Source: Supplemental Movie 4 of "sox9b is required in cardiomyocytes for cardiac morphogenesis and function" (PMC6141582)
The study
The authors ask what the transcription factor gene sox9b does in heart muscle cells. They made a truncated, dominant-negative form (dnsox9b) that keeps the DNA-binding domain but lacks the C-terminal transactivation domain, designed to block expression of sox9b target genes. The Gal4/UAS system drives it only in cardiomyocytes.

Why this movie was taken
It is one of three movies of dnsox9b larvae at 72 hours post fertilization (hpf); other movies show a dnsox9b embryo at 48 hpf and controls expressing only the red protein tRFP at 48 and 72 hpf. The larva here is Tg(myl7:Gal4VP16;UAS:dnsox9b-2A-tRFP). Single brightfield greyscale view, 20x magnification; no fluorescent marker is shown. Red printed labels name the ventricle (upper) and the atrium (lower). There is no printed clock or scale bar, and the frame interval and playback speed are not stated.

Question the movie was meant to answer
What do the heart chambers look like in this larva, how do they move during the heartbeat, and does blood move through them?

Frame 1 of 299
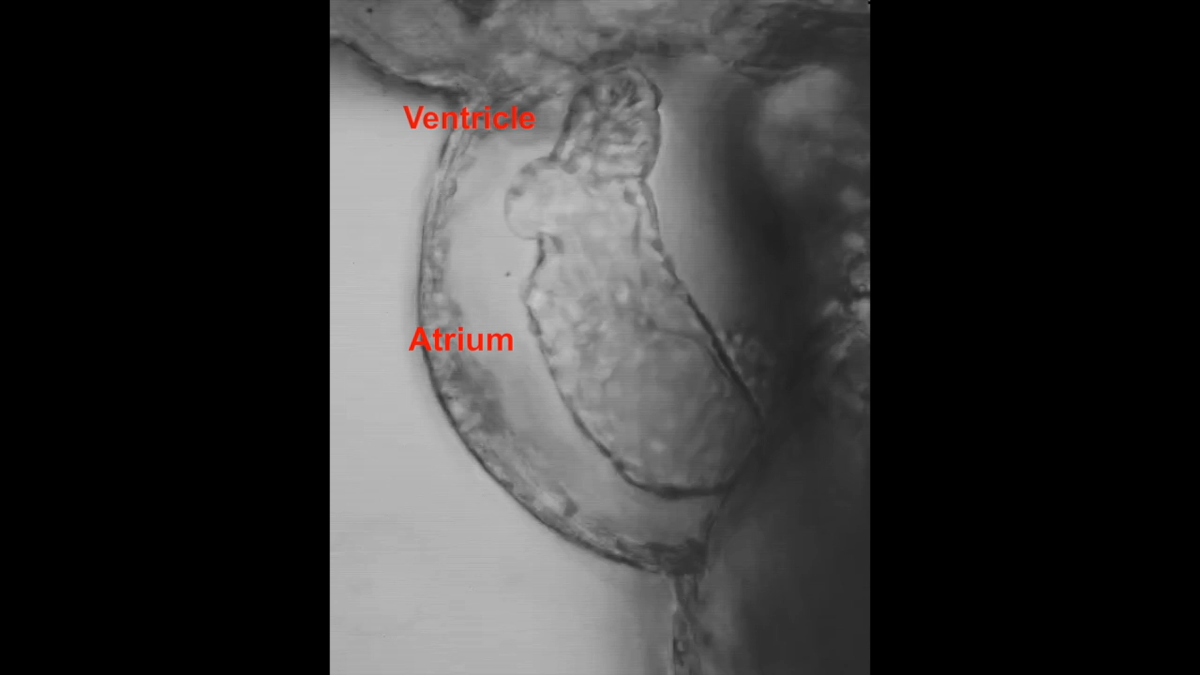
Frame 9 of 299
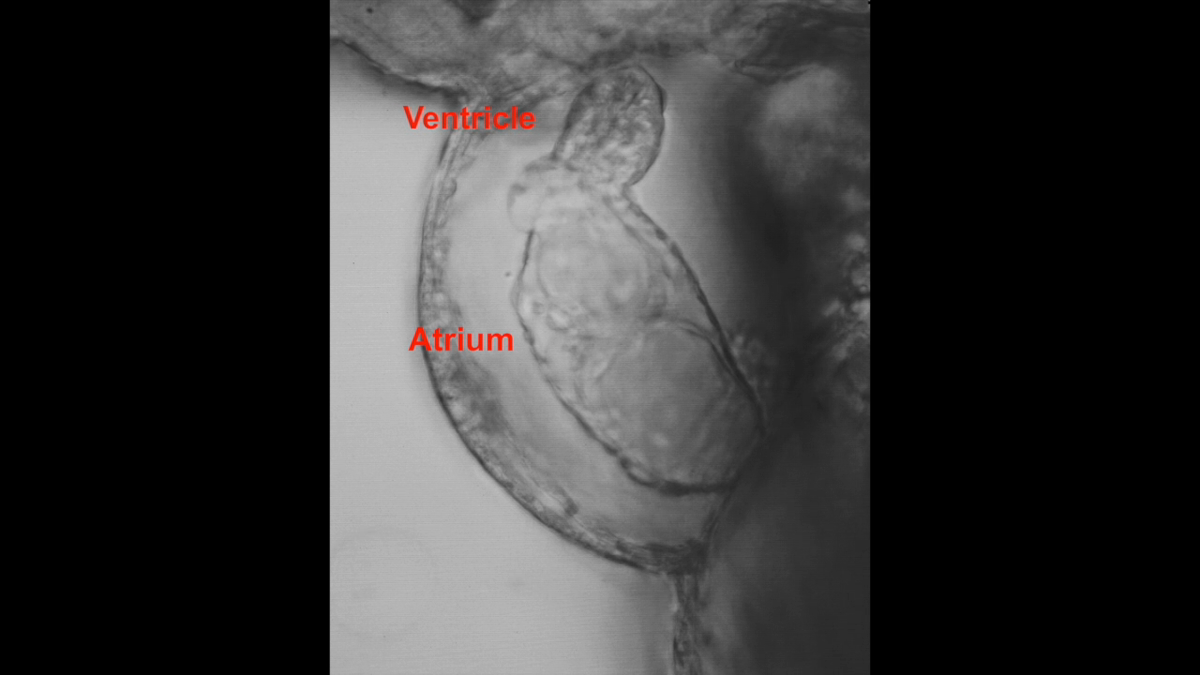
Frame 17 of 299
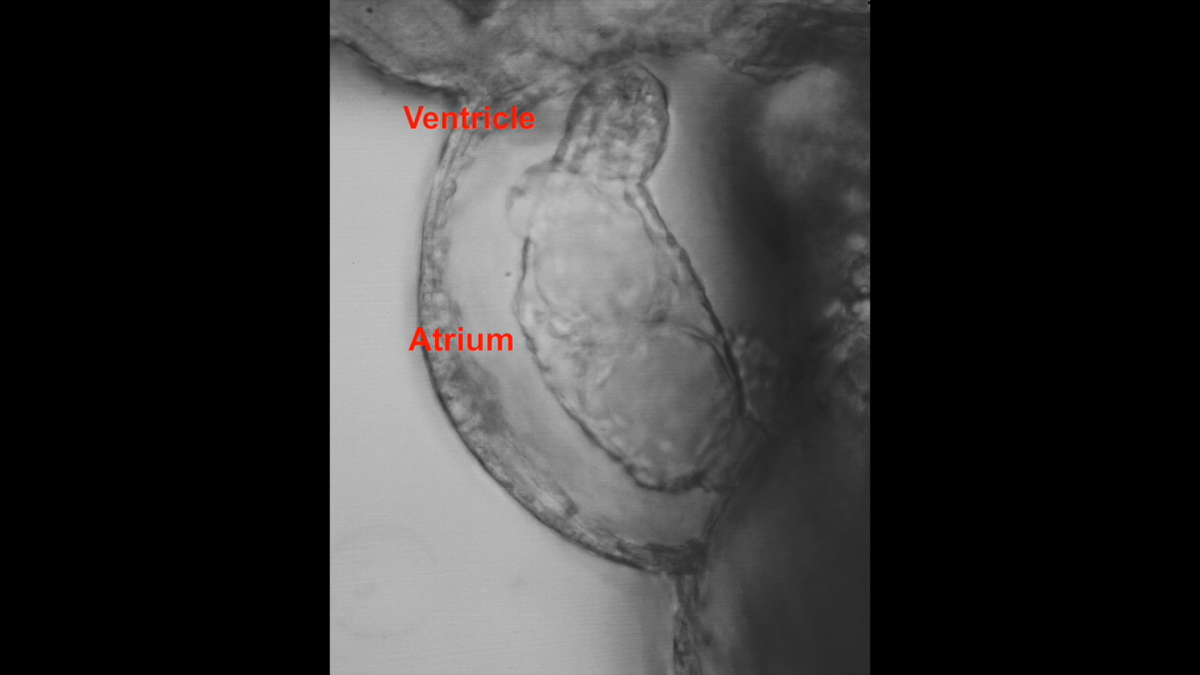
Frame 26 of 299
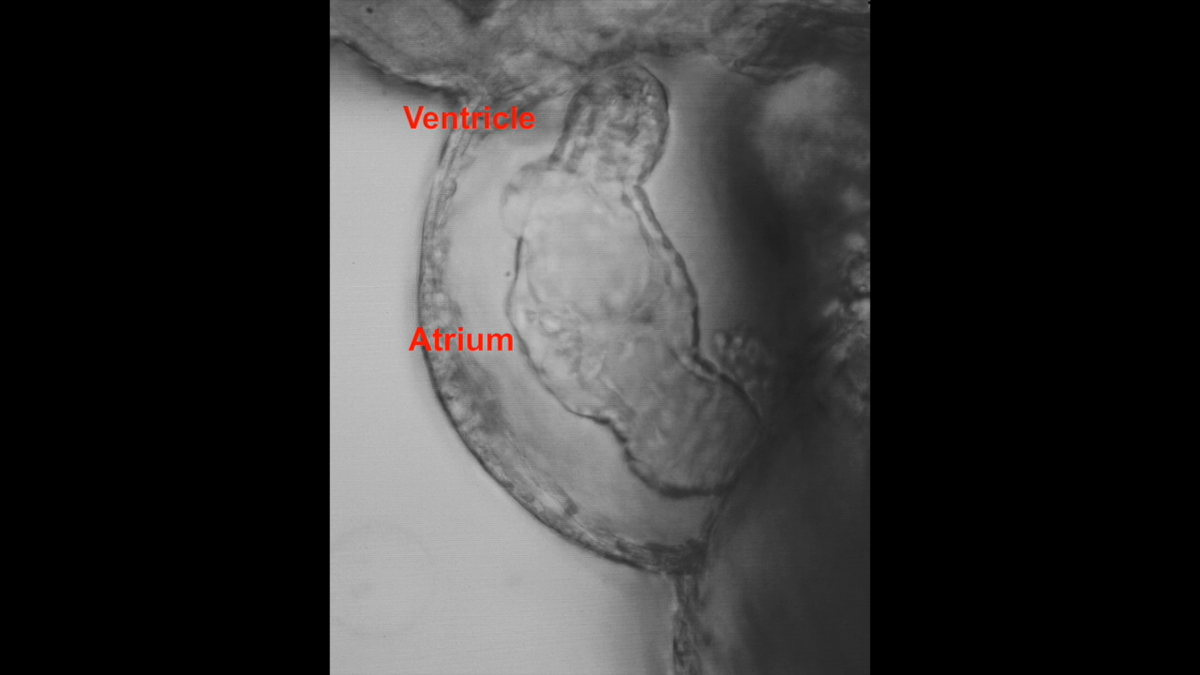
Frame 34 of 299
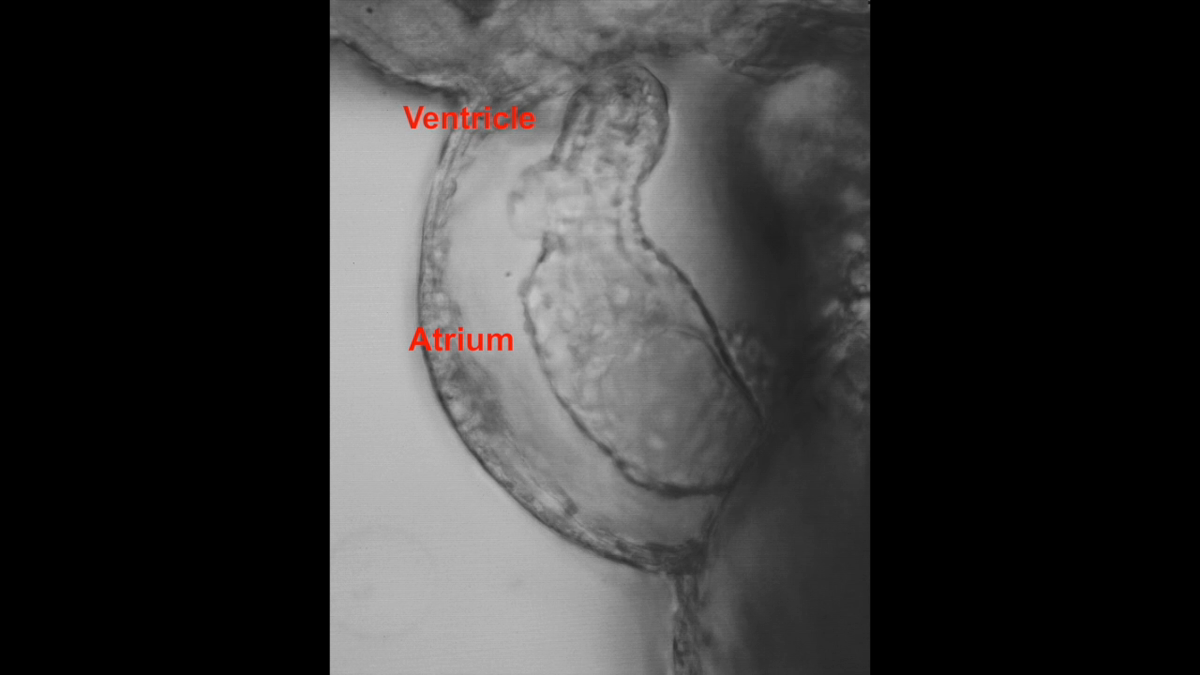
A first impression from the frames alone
A thin pouch over a muscle gap bulges passively with every atrial squeeze. Seen: the beaded muscle wall ends at a free edge and a clear membrane domes across to the ventricle, standing out most beyond the edge during the canal-half squeeze (34, 69, 103, 196, 230) and least at rest. It keeps its shape, and does not visibly empty into the pericardial fluid. Inference: the reported hole may be a gap in myocardium sealed by endocardium or another thin layer, an aneurysm-like patch that wastes stroke, rather than an open leak.

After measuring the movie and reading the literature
Dome over heart-wall hole moves with each beat
In one fish larva whose heart muscle lacks normal sox9b activity, a place the authors labelled a hole in the atrium is covered by a thin clear dome with no visible opening in this view; in nine of nine beats it stands out most when the muscle beside it pulls inward, mainly because that muscle moves away and not because the dome moves out.

The deciding tests cannot be run on this movie: there is no muscle or endocardial marker and no dye. What covers the gap, and whether it leaks, stays untested. Everything below concerns one larva; 0 of 5 other movies showed a similar dome in the early frames sampled, and the controls show this corner too poorly to count as a clean absence.

The authors label a spot in this larva's atrium, beside the canal to the ventricle, as a hole. The first reader saw a thin clear dome covering the place where the muscle wall stops. That is correct. The dark edge ends abruptly and a faint outline arches on to the ventricular corner, and its edge can be tracked through nine of nine beats. The file has no repeated frames.

The motion needs correcting. Each beat starts at the inflow end. As that end contracts, the dome moves outward about 11 pixels and the neighbouring muscle about 6. When the muscle beside it contracts, the wall pulls in about 25 pixels and the dome follows by 13. The pouch therefore stands out most during the local squeeze, 33 pixels against 16 at rest, mainly because the wall has moved away; the dome itself was furthest out 5-7 frames earlier.

Some measurements speak against ballooning at any phase. On the outward push an inner line moves as far as the dome, and the traced arc becomes slightly flatter, 11.0 against 12.4 pixels. The arc tracing is incomplete and biased towards constant shape, so this is weak. A passive patch fits the lag and the smaller excursion, but its length was not measured.

Fluid beside the dome shows no extra disturbance in the squeeze, 0.98 against 0.95. Clear plasma would be invisible, and the one speck there is optical dirt, so a leak is not excluded.

The nearest known work is the source paper itself. Its Fig. 2j,k places the hole asterisk inside this dome, and its Fig. 4 legend mentions endocardium pushing through a hole in myocardium, though I could not find that arrow in print. Place and main inference are thus already published; only the beat-by-beat motion is left as new. Figs 1, 5 and 6 were not opened as images.

A rival remains. A faint line about 27 pixels inside the dome moves with the wall. If it is endocardium, the dome holds jelly between separated layers; it may equally be an out-of-plane rim. Muscle and endothelial reporters imaged through the beat would decide. Wasted stroke was not tested.

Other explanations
1. Jelly-filled blister (about 25%): endocardium stays inside as the inner line, the outer dome is very thin muscle or matrix. For: inner line about 27 px inside the dome, correlated with the wall (r 0.94). Against: faint (about 6 grey levels), may be an out-of-plane rim of the opening; no marker.
2. Thinned but unbroken myocardium, or loose canal muscle in profile (about 20%). For: brightfield cannot identify muscle; a dark cell-like knob sits on the dome at about (515,190). Against: abrupt end of the dark wall; dome lags the wall.
3. Attached proepicardial or epicardial cells (about 5%). For: a proepicardial cluster is visible elsewhere (Fig. 2j). Against: the paper's text reports no epicardial cells on the atrial muscle at 120 hpf.
4. Open leaking hole with the dome a defocus image (about 5%). Against: a continuous contour that moves every beat, no extra activity in adjacent fluid. For: clear plasma would be invisible, so it is not excluded.
5. Drift or repeated frames: not supported by; the motion repeats with each beat and differs between dome and wall.
Explanations 1 and 2 overlap with the best explanation in how the dome moves; motion alone does not separate them.

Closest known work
Nearest: PMC6141582 (source paper, opened): same larva and spot, called a hole, with endocardium through a myocardial hole stated in the Fig. 4 legend for this line. Left as new: only the relative motion of dome, inner line and wall through 9 beats, in one larva.
PMC6329608 (opened, keyword passages): klf2 mutant zebrafish lose wall integrity by contraction-dependent cardiomyocyte extrusion. Differs: extruded cells, no dome over a gap in what I read.
PMC8569146 (opened, keyword passages): mouse Dsg2 mutants with atrial rupture and pericardial bleeding. Differs: open rupture, mouse.
PMC1523202 (opened, keyword passages): zebrafish cadherin2 mutant hearts. No gap and dome in the passages read.
PMC6739419 (opened, keyword passages): endocardial growth matched to atrial size; no herniation in the passages returned.
PMC8752364, PMC8216718, PMC11234374: search abstracts only, not opened.

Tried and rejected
Automatic dome outline: stable arcs, but it did not reach the muscle tip and its window follows the tracked edge, so no full area or volume is claimed. Fluid activity as a leak test: negative, but there are no tracer particles and the lumen is only a check that the measure responds to motion. The speck in the fluid rejected as a tracer: same position in 3 of 3 other movies tested. Blood entry into the dome and full arc length were not measured. Seven literature searches found no closer match than the source paper.

